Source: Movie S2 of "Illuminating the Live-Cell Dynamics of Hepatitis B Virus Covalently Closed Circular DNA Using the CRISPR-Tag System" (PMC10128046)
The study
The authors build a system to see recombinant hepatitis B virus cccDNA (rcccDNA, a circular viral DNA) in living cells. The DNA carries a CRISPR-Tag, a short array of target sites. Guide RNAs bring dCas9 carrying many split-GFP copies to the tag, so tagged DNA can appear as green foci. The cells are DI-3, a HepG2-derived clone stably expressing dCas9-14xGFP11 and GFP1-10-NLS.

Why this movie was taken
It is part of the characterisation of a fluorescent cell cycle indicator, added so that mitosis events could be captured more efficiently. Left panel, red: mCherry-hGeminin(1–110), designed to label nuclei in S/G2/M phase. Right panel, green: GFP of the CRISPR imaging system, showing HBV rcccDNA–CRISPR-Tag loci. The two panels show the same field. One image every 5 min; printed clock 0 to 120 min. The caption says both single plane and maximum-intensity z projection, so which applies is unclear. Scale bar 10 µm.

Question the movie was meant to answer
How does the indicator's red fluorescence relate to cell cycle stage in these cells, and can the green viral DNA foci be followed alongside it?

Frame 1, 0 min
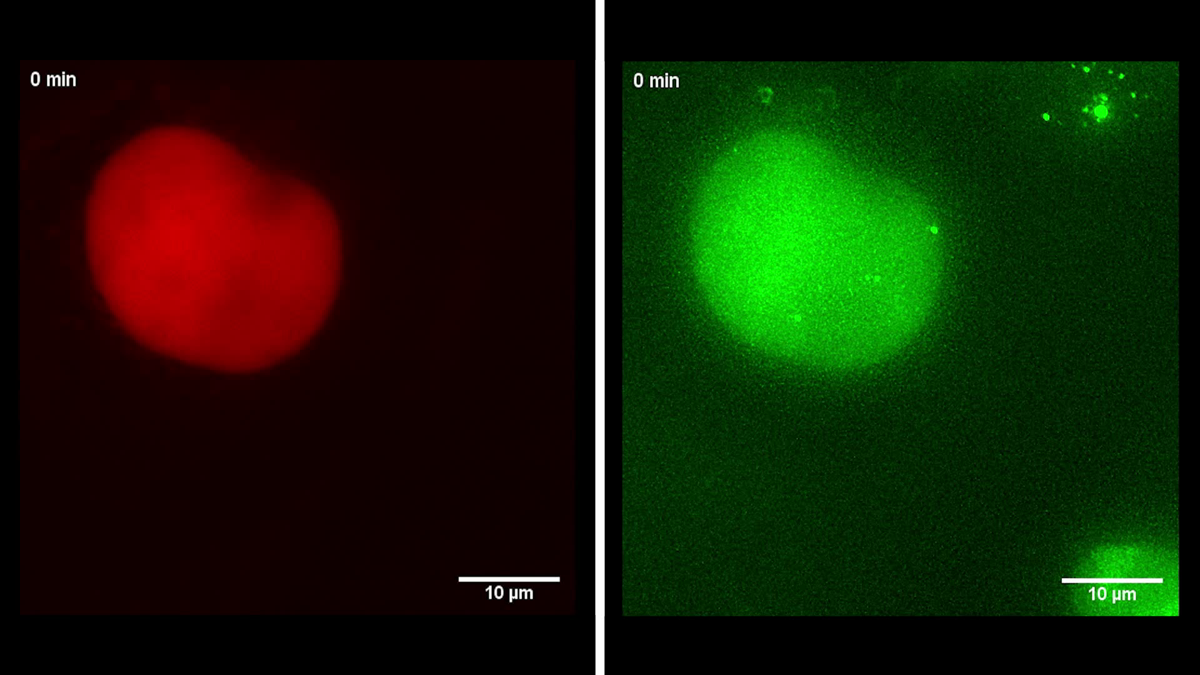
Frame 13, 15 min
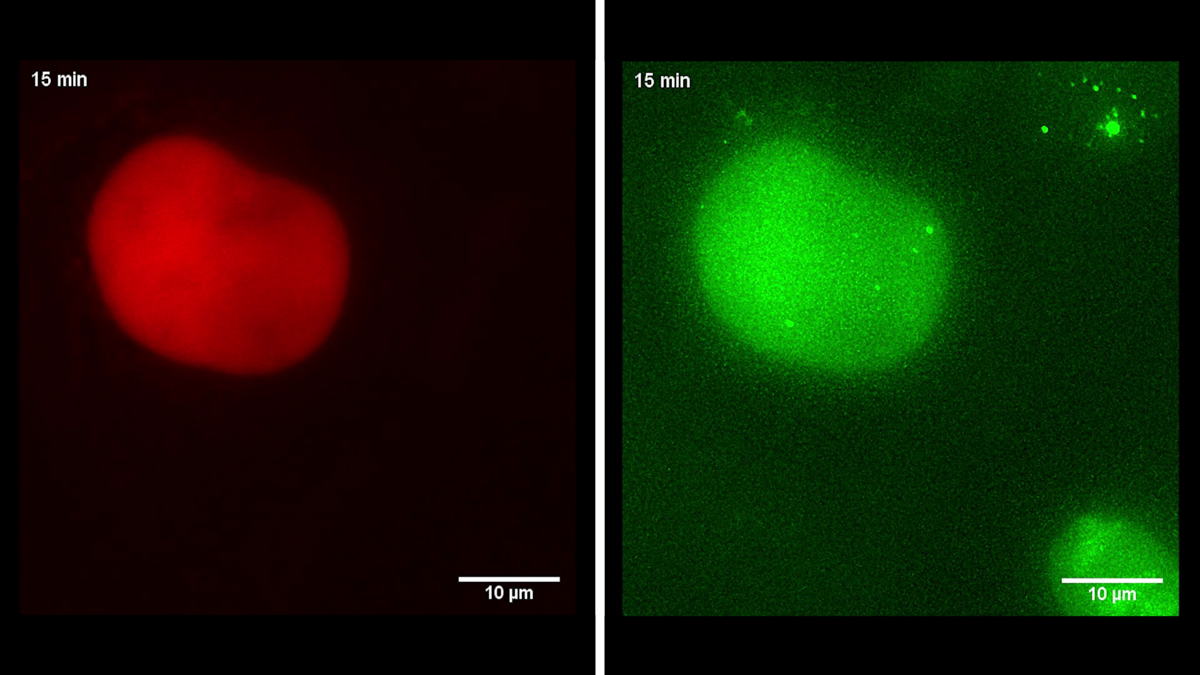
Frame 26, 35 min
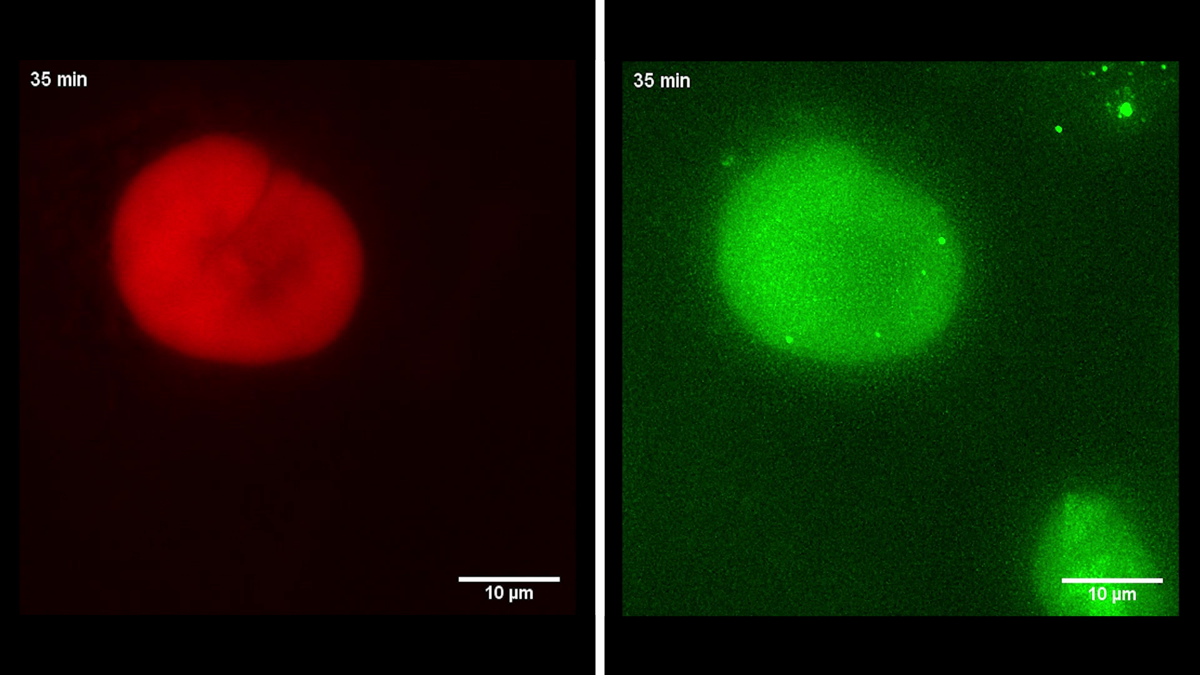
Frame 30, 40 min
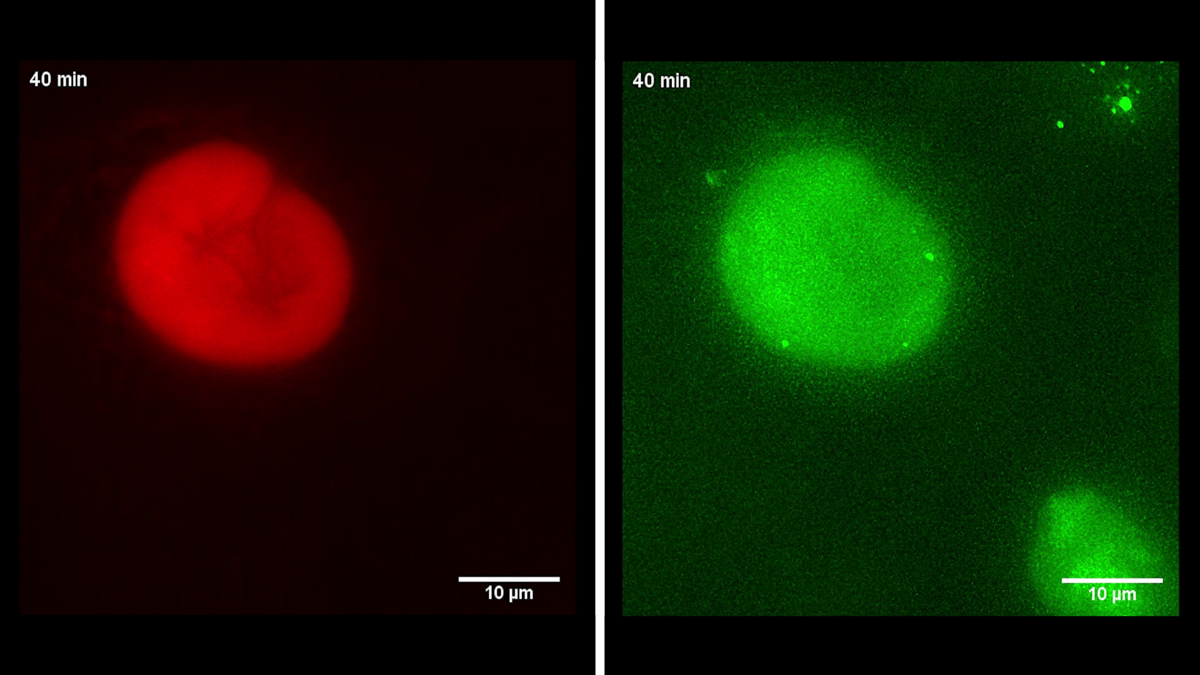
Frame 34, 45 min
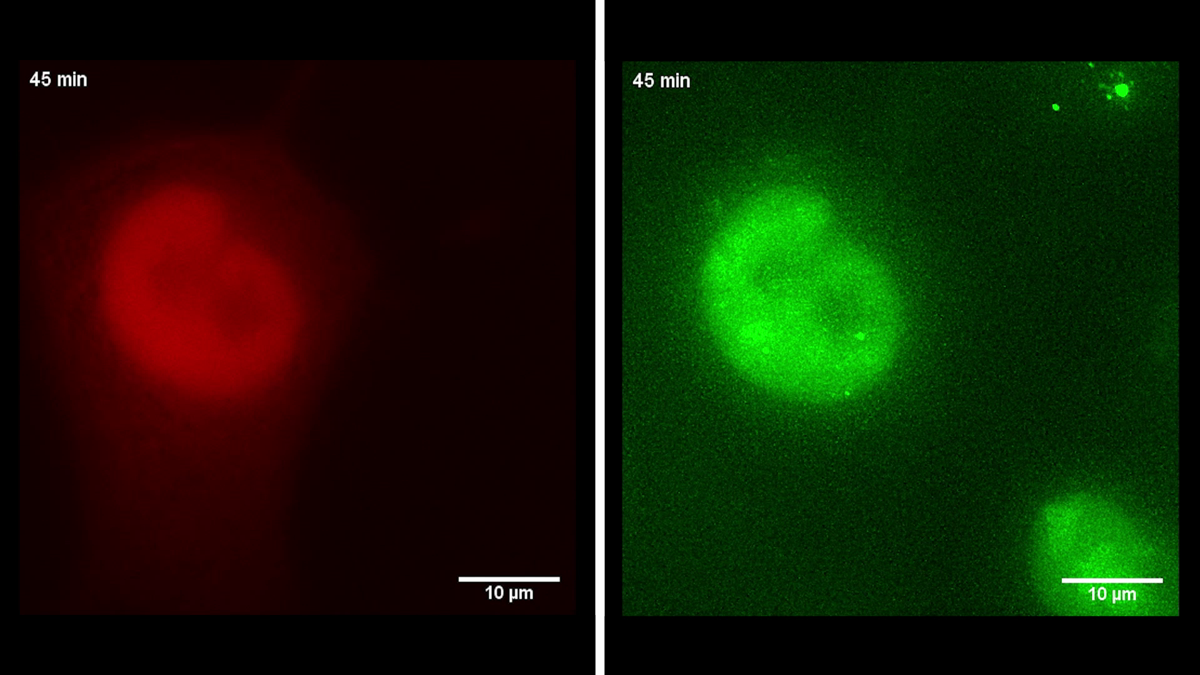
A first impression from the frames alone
Candidate viral DNA foci end up at the nuclear margin before the envelope opens. Seen: at 0 min one bright focus is peripheral, while a single focus and a close pair lie in the interior. The single focus reaches the opposite margin by 25 min and stays there. Another interior focus is near the lower margin by 35-40 min. At 40 min the three clear foci all sit near the nuclear edge. Inference: episomes not built into chromosomes may be squeezed outward as chromatin compacts, or may attach to the envelope or to peripheral chromatin. This would place them where they could be lost when the envelope opens. The numbers are tiny. Nuclear rotation, shrinkage, infolding or focal-plane changes could give the same projected picture, and the identity of the second interior focus across frames is uncertain.

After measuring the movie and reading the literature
Viral DNA spots show no reliable outward move
In one cell about to divide, two of four glowing viral DNA spots ended up nearer the edge of the nuclear picture, but one moved slightly inward, one was still in the middle five minutes before, and four of five other dividing cells from the same paper showed no such gathering at the edge.

The question is whether viral DNA foci gather at the nuclear margin before the envelope opens. The decisive test, 3D distance to the lamina in many HBV cells, cannot be run on these files. Red floods the cytoplasm in the 45-min image, so opening falls between 40 and 45 min.

Seen: 2 of 4 traceable foci in one cell end nearer the edge. B goes from 4.6 µm to 1.3 µm between 0 and 25 min and stays within 2.1 µm. C ends at 1.4 µm after jumps of up to 4.8 µm, and its identity is not secure. A moves inward, 0.9 to 2.1 µm. A fourth focus is 4.0 µm inside at 35 min. The mean edge fraction of A-C does fall by half, from 0.51 to 0.26, so the 40-min picture described by the first reader is fair. But it is not a shared outward movement, and at 45 min a focus lies 4.2 µm inside the remaining outline.

Chance: random wandering within the measured outlines reproduces the end state in 5-9.5% of runs with measured or published step sizes, and in about 1% with slower steps. The end point was chosen after looking. This neither proves nor excludes a directed part.

Geometry: in-plane rotation and shrinkage cannot account for B. Tilt or focal change can contribute, because B brightens and tightens while the nuclear edge sharpens. The caption and Methods disagree on single plane or z-stack.

Other cells: in the last image before opening, 4 of 5 untethered-episome cells do not have their foci at the rim (HBV 0.43-0.84; plasmid 0.08 and 0.65; LANA- TR+ mean 0.50; LANA+ TR- mean 0.63). One, HBV(ΔX), has its two detectable foci at 0.07 and 0.18. Only one is wild-type HBV, and they are sampled every 10-15 min in projection, so a late or vertical shift could be missed.

The paper does not report edge distance in the figures and text I opened. The nearest work describes mitotic sorting of plasmid foci away from chromosomes; what would be new is the step before opening, and that is not established.

My reading, inferred at about 60%, is undirected wandering plus projection and selection. 'Not real' refers to the proposed general relocation, not to B's measured path. Expulsion or attachment remains untested and together gets about 13%.

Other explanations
1) Focal-plane change or rolling of the nucleus out of plane as main cause (about 22%). For: B gets brighter (73 to 126) and tighter (sigma 0.30 to 0.24 µm) as it goes out, and the red edge width goes 2.0, 1.75, 2.1 µm; the cleft sharpens from 25 min. Against: the other cells give no help; A moves little. Caption says both single plane and projection; Methods say z-stacks: unresolved. 
2) In-plane rotation or shrinkage alone (about 3%). Against: outline turns by -8 to +8 degrees through 40 min; B's radius grows 6.7 to 9.4 µm, which rotation about the centre cannot do; area falls 468 to 417 µm², about 0.7 µm of radius, versus 3.2 µm for B. 
3) Outward expulsion by compacting chromatin (about 9%). For: B and C, falling mean fraction, slow-step null, ΔX cell. Against: A, fourth focus, 4 of 5 other cells. 
4) Attachment to envelope or peripheral chromatin (about 4%). For: B stays within 2.1 µm from 25 min. Against: A drifts inward, no lamin label, same non-repeats. 
The remaining 2% is linking error in C.

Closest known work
PMC10559310 (opened) is nearest: in HeLa, 13 of 15 plasmid foci formed in the inner nucleoplasm were sorted from chromosomes into the cytoplasm in mitosis, 2 of 15 left in interphase. Same: non-chromosomal DNA separates from chromosomes. Left as new: only a possible shift to the rim before opening, which is not established here. 
PMC10128046 (opened, source): same foci; detachment in metaphase and loss, no edge distance. 
PMC10338514 (opened): inward folding and slight area decrease in prophase HeLa nuclei, no episomes. 
PMC8776997, PMC8823707, PMC12857182: search abstracts only, not opened.

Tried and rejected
Rotation or shrinkage alone. False foci from noise in this movie. A single chance figure of 9%: replaced by six versions, because the answer depends on step size (0.8-9.5%). A general outward shift: tested in five other cells, weakly present in one. Detector limits: S3 HBV images also give 5-11 dark peaks, and S1 LANA+ TR- 0-5 before opening, so some weak detections may be false; the bright foci are visible in the pictures. Post-opening outlines in S1 are not nuclei and were not used. My first S3 scale-bar reading caught a border, corrected; fractions do not depend on it.

